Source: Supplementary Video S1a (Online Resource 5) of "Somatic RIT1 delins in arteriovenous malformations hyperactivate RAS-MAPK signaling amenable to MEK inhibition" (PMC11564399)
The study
The authors found variants of the gene RIT1, which encodes a RAS-like protein, in tissue from patients with arteriovenous malformations. They express human RIT1 variants in a mosaic of endothelial cells in zebrafish embryos and examine the tail vasculature.

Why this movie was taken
Video S1 compares circulation in the tail of an uninjected Tg(fli1a:Gal4) embryo (a) and an embryo injected with the RIT1 P2 variant (b). From the file order this is taken to be the uninjected control; no label in the frames confirms it. It is a single greyscale transmitted-light (brightfield) view of an anaesthetised embryo lying on its side, with no fluorescent marker shown. The vessels of interest are the dorsal aorta and the caudal vein. The methods give a 1 s interval for brightfield time-lapses; the file has 181 frames, with no printed clock. The embryo's age is not stated for this video. Scale bar 50 µm.

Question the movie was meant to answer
Where does blood move in the tail of this embryo, and in which directions?

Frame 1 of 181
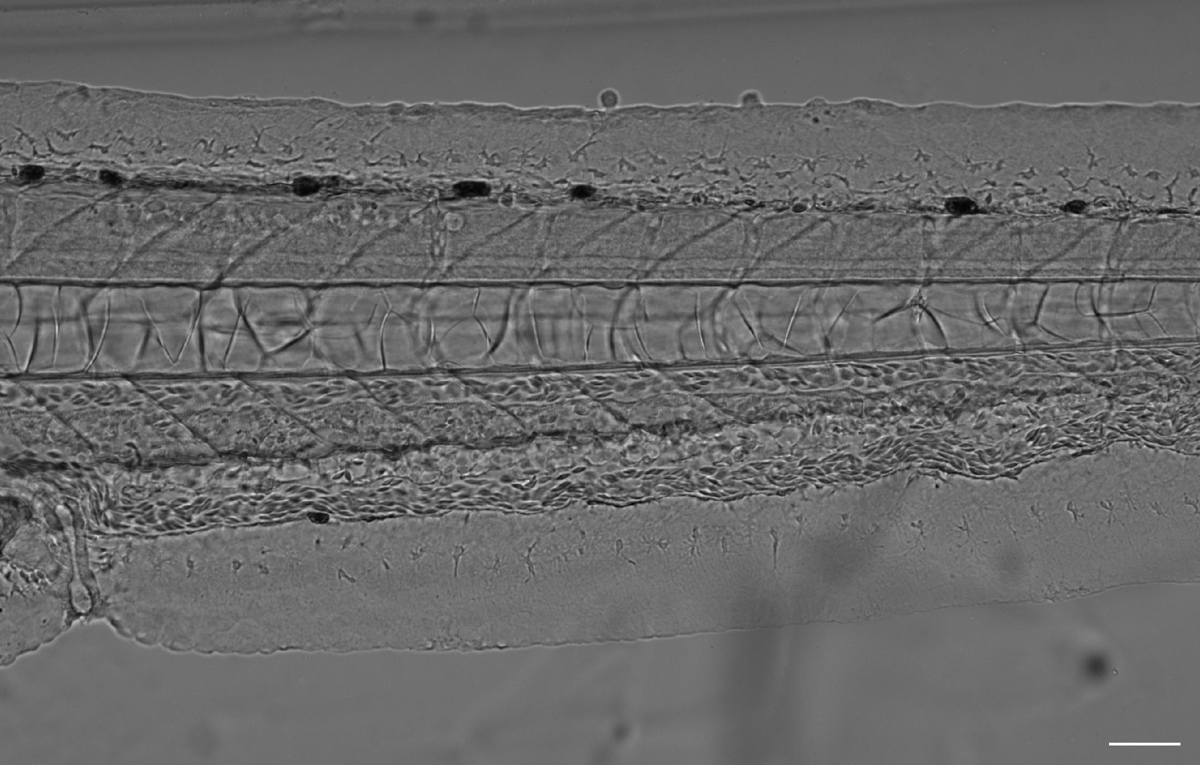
This is the tail circulation of a zebrafish embryo, a closed loop that the heart normally drives. In zebrafish generally, the dorsal aorta carries blood tailward just beneath the notochord, and the caudal vein returns it headward along the ventral side. Intersegmental vessels run up between the somites as finer side loops. Arteriovenous malformations short-circuit such a layout by joining artery to vein directly, so this embryo, presumably the uninjected control, should show where blood goes when endothelial cells carry no introduced RIT1 variant.

Blood cells already fill both main channels. Oval cells, probably erythrocytes, line up beneath the large vacuolated notochord cells in the aorta, and a denser, broader population lies lengthwise in the caudal vein above the ventral fin fold. Between them, rounder, less ordered cells occupy what is probably the caudal haematopoietic tissue, threaded by a venous plexus. Faint upright tubes crossing the notochord and neural tube are likely intersegmental vessels. The cloacal opening marks the trunk end of the view, so the tail tip lies at the opposite end.

The cells' alignment with the vessels fits flow, but packed, stationary erythrocytes could look similar. A single frame cannot establish movement or direction; only later frames can.

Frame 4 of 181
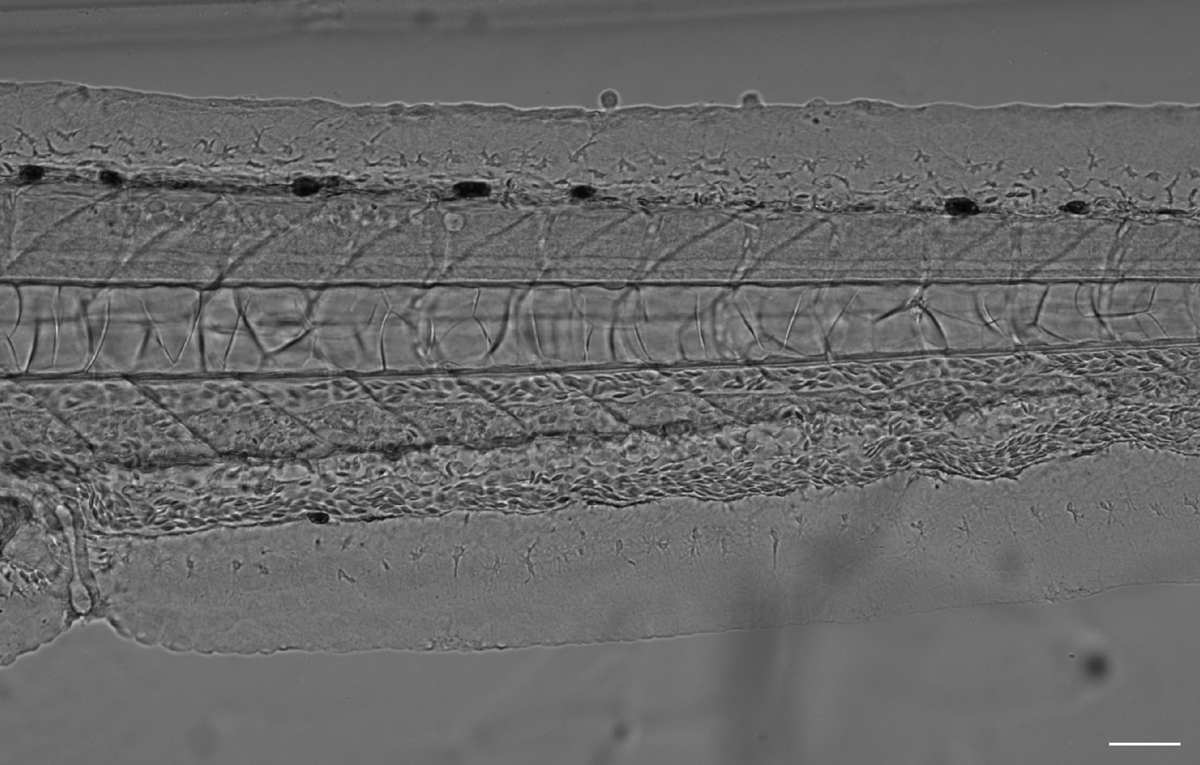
Blood is circulating: erythrocytes are replaced in both the aorta and the caudal vein from one frame to the next, while notochord cell borders, pigment cells and fin edge stay put. This argues against the packed, stationary erythrocytes I left open earlier, and against a body twitch shifting the whole tail.

The cells remain crowded in both channels, so inflow and outflow roughly balance. Oval cells also come and go along the dorsal pigment line, probably inside the dorsal longitudinal anastomotic vessel, and the contents of some intersegmental vessels change. The fine side loops are therefore probably perfused too.

Direction stays unresolved. In about one second, if the stated interval applies, cells move too far to be matched individually, and zebrafish hearts typically beat two or three times. Tailward aortic and headward venous flow remain the expectation from other work, and nothing here yet confirms or excludes a direct artery-to-vein connection.

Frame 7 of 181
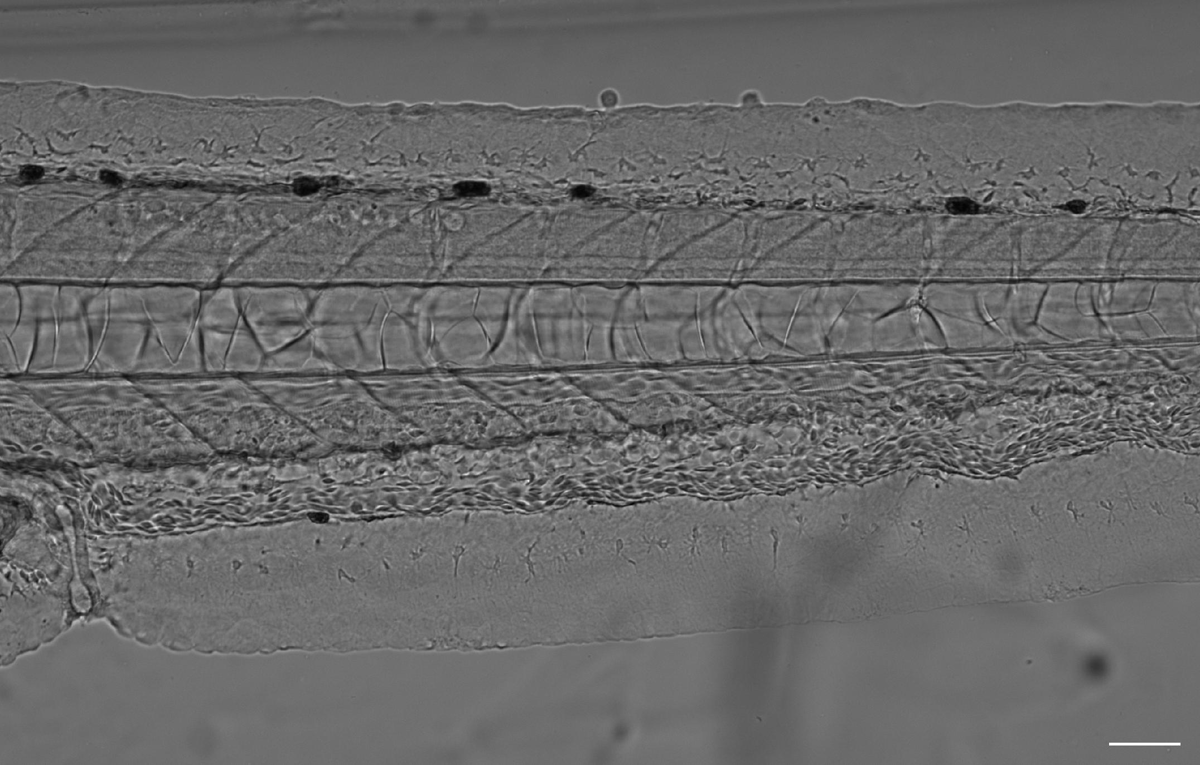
Aortic blood is moving in pulses, while venous return is steadier. Erythrocytes in the aorta were crisp ovals at the last note, lost their outlines within one frame of it, and are now drawn out into lengthwise streaks. Notochord borders and most caudal vein cells stay sharp, so this is motion blur from faster aortic flow rather than lost focus. The last note probably caught the aorta near diastole and this one nearer systole. Single frames about a second apart sample the heartbeat at scattered phases, so they cannot give its rate.

In the vein, cells are exchanged but remain densely packed and individually resolved, as expected if small vessels and the plexus damp the pulse and so lower its peak speed. The vein is only slightly wider than the aorta here, so width alone would not slow the blood much. Cell-like bodies also appear in some intersegmental vessels, including one crossing the neural tube, supporting perfusion of these loops.

The contrast between a pulsatile artery and a calmer vein gives no sign of a large shunt here, but does not exclude one. Streaks show the axis of flow, not its direction.

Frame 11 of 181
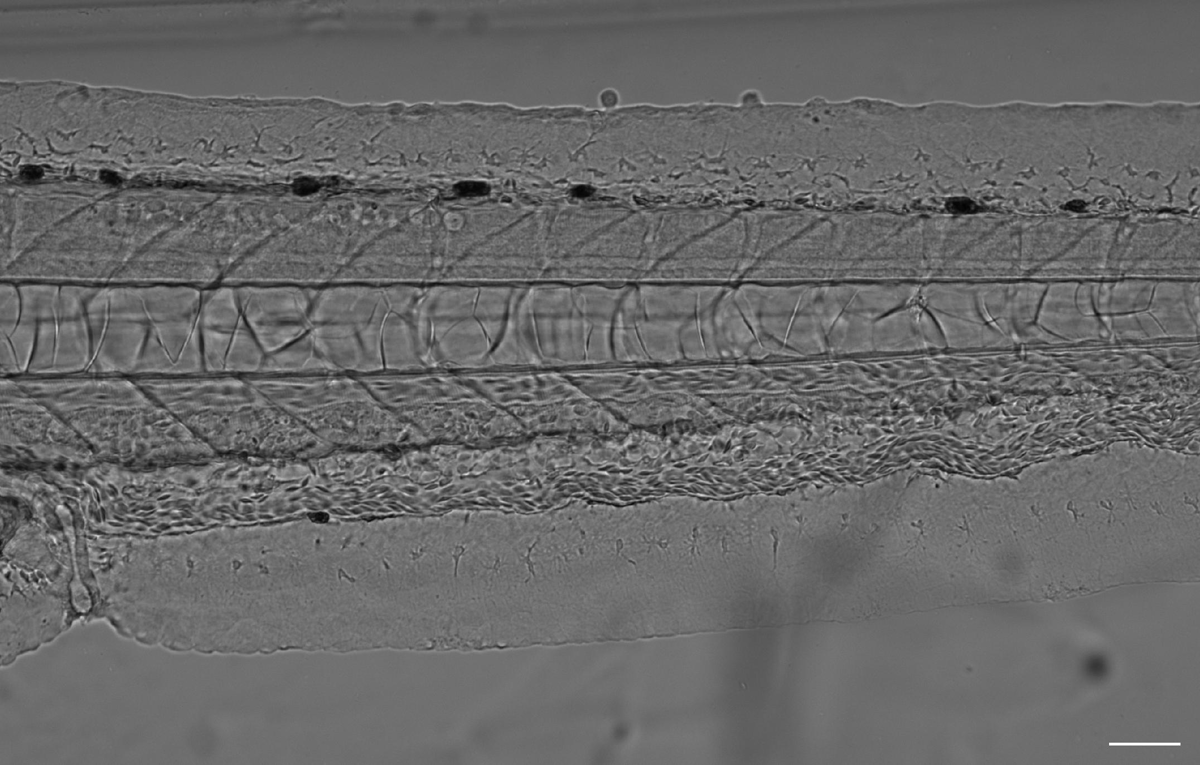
The circulation holds a steady pattern, with the heart still driving pulses of blood through the aorta. Aortic erythrocytes stay in the fast, streaked state throughout this interval: their outlines partly return once or twice, most clearly one frame ago, but they never regain the crisp ovals of the second note and are drawn out again now. Samples about a second apart can alias the heartbeat, so several streaked frames in a row are not one long systole; they are probably similar phases of successive beats.

Erythrocytes also pass through the tissue between artery and vein. Dark, narrow cells, some lying across the tail axis, appear and disappear among paler, rounder cells that stay in place. The mobile cells are probably erythrocytes turning edge-on within the venous plexus, and the fixed ones stromal or blood-forming cells of the caudal haematopoietic tissue. Such traffic fits a normal plexus feeding the vein and need not mean a shunt.

The caudal vein stays crowded as its cells are exchanged, so its return flow continues without obvious stasis. Cells still cannot be matched between frames, leaving direction unresolved.

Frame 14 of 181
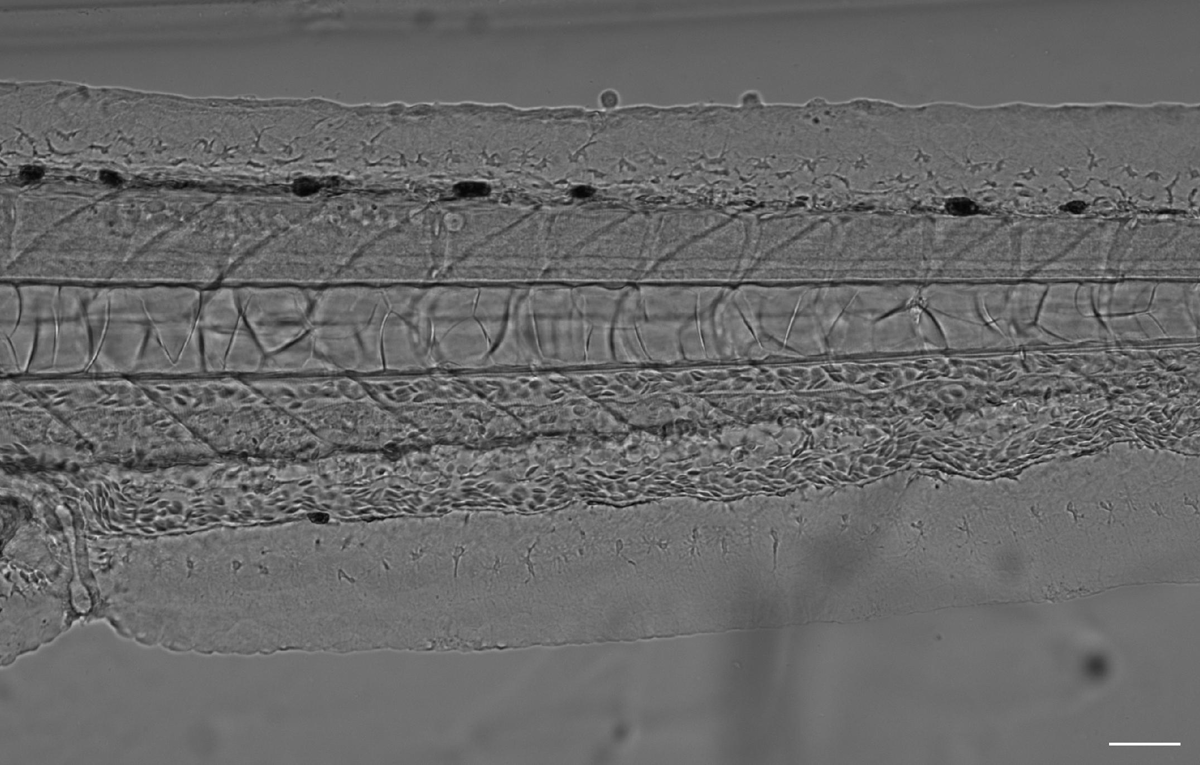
The aorta has slowed enough between pulses for its erythrocytes to be seen one by one. They were drawn out along the vessel at the start of the interval and for about a second after, then sharpened into separate cells that stay resolved in the last two frames. Some now lie broad face on and others narrow and tilted across the vessel. Zebrafish erythrocytes are flattened ovals, so they are probably tumbling as shear falls, although less motion blur also helps reveal their shapes.

Venous cells near the cloaca also look rounder and less aligned now, while those farther tailward remain mostly lengthwise. Some of the pulse may therefore reach the vein, in much weaker form than in the artery; in other zebrafish work the axial vein pulses only weakly (PMC6294260). A modest venous pulse would not by itself mean a shunt.

Elongated bodies appear at the dorsal end of one intersegmental vessel, near the probable anastomotic vessel, again suggesting perfusion. Flow direction remains unresolved.

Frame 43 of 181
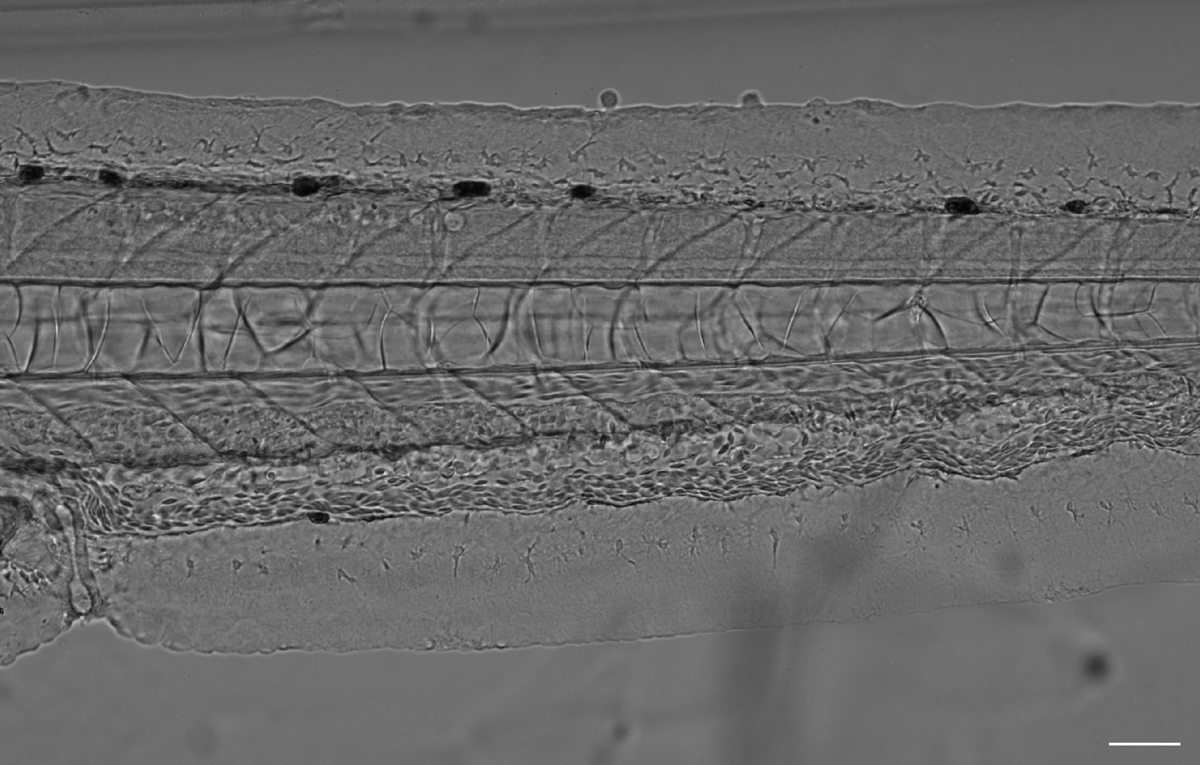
The tail circulation is in a steady state: over roughly half a minute, if the 1 s interval holds, the heart keeps perfusing the same routes without visible vessel remodelling or stasis. Aortic erythrocytes, separate ovals at the start, are streaked lengthwise now, but they pass through sharp and streaked states repeatedly in between, so this is a different phase of the pulse and not a lasting acceleration. The slow, orderly return of these states, about every 12 frames, probably reflects a regular heartbeat sampled close to a whole number of beats per frame; the true rate remains unknown.

The caudal vein stays crowded, with its cells still resolved while aortic cells blur, again fitting a lower peak speed in the return path. Both channels keep their calibres, a little over 20 µm, and erythrocytes still exchange in the plexus and along the probable dorsal anastomotic vessel. That stability suggests inflow and outflow stay balanced. The haematopoietic tissue itself is less still: a round body enlarges to about 6–7 µm at the end of a pale space just dorsal to the vein near the cloaca, perhaps a blood-forming cell, a leukocyte or a protrusion of a stromal cell. No new artery-to-vein channel is apparent, and flow direction still cannot be read.

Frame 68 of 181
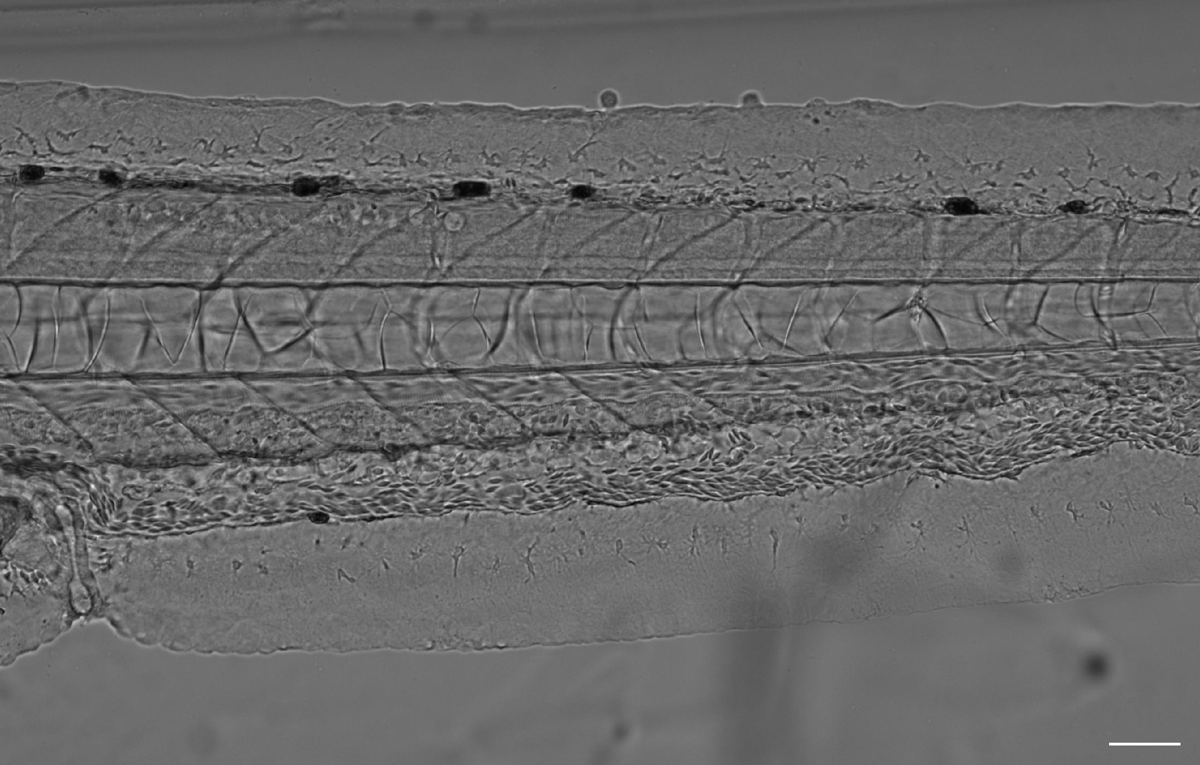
The heart is still perfusing the same closed loop, and the vessels have not visibly remodelled since the last note. Aortic erythrocytes are streaked at both ends of the interval, but twice in between they sharpen into ovals and hold that shape for several frames. The pulse therefore persists, its streaked phase returning about every 13 frames, still too coarsely sampled to give a heart rate. The caudal vein remains packed, with its cells individually resolved, so drainage appears to keep pace with inflow.

The intersegmental vessels are perfused, but their direction cannot be read. A cell appears in one of them just above the notochord, and one frame later a body lies further dorsal along the same tube. The two need not be the same cell: in other work, blood in venous intersegmental vessels alone moves at about 250–750 µm per second (PMC6294260), enough to clear the whole visible vessel between frames if the interval is 1 s. In the plexus, a few narrow, tilted cells appear again, suggesting slower passage there. The round body that had enlarged just dorsal to the vein near the cloaca is gone. Direction in the aorta and vein remains unread, and no obvious shunt has appeared.

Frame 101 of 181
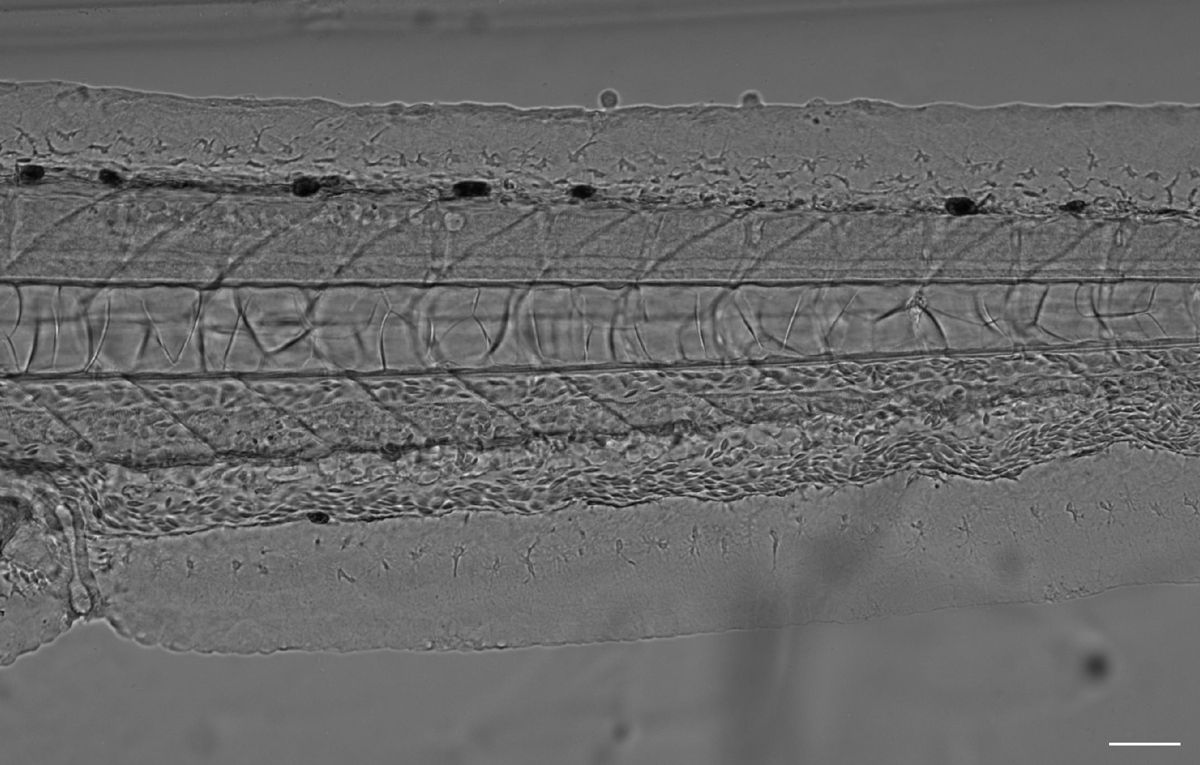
The heart keeps driving pulsatile flow through an unchanged vascular layout, and the difference in aortic erythrocytes is one of phase. They were streaked at the last note and are separate ovals now, but in the latest cycle they pass from sharp, with some cells tilted across the vessel, to long streaks within about two frames, then regain their outlines more gradually. A fast rise and slower decay would fit systolic ejection followed by arterial runoff. However, sampling about once a second builds this waveform from many beats and could even play it backwards, so my earlier link between tumbling and falling shear is less secure.

The caudal vein remains packed and similar in calibre, suggesting that drainage still matches inflow. Cell-like bodies come and go at the dorsal end of an intersegmental vessel and along the probable anastomotic vessel, supporting continued side-loop perfusion. In the haematopoietic tissue just dorsal to the vein near the cloaca, a dark body shifts by a few micrometres toward the cloaca over the last third of the interval, far slower than any erythrocyte, so it is probably a cell crawling in or along the plexus. No new artery-to-vein channel is apparent, and main-vessel direction remains unread.

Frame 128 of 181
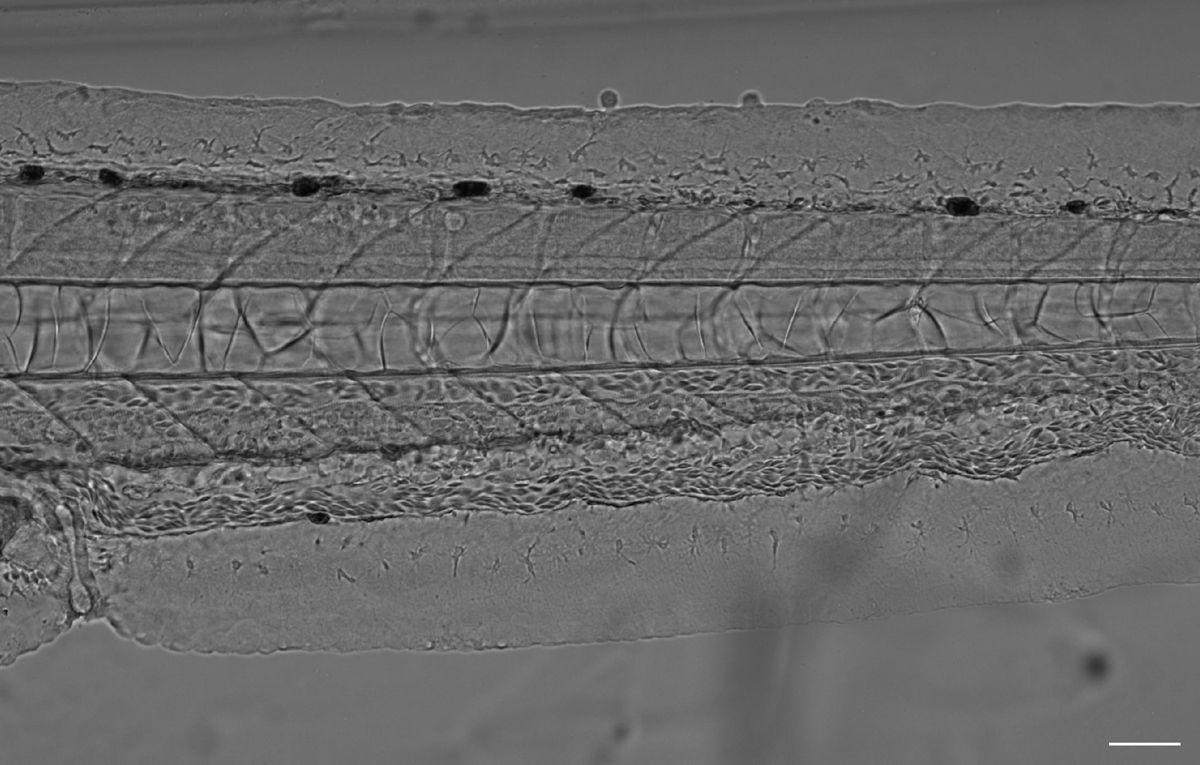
The heart keeps a regular rhythm, and the tail circulation remains in the same state. Aortic erythrocytes are ovals, only slightly drawn out, as in the last note. In between they stay sharp for several frames, some tilted across the vessel, blur into streaks within about one frame, then regain their outlines more slowly. This repeat of the earlier asymmetric sequence suggests a stable beat rather than irregular surges, although aliasing still prevents reading its rate or true time order.

The caudal vein stays packed at a similar calibre, and its cells remain resolved while aortic cells blur, so its peak flow is probably slower and return still matches inflow. Bodies in one intersegmental vessel lie dorsally, then more ventrally, then between. They are probably different erythrocytes passing through, so their order gives no direction. The dark body in the haematopoietic tissue moves a few micrometres farther toward the cloaca and then stops, as a crawling leukocyte or blood-forming cell might. No new artery-to-vein channel is apparent, and main-vessel direction remains unread.

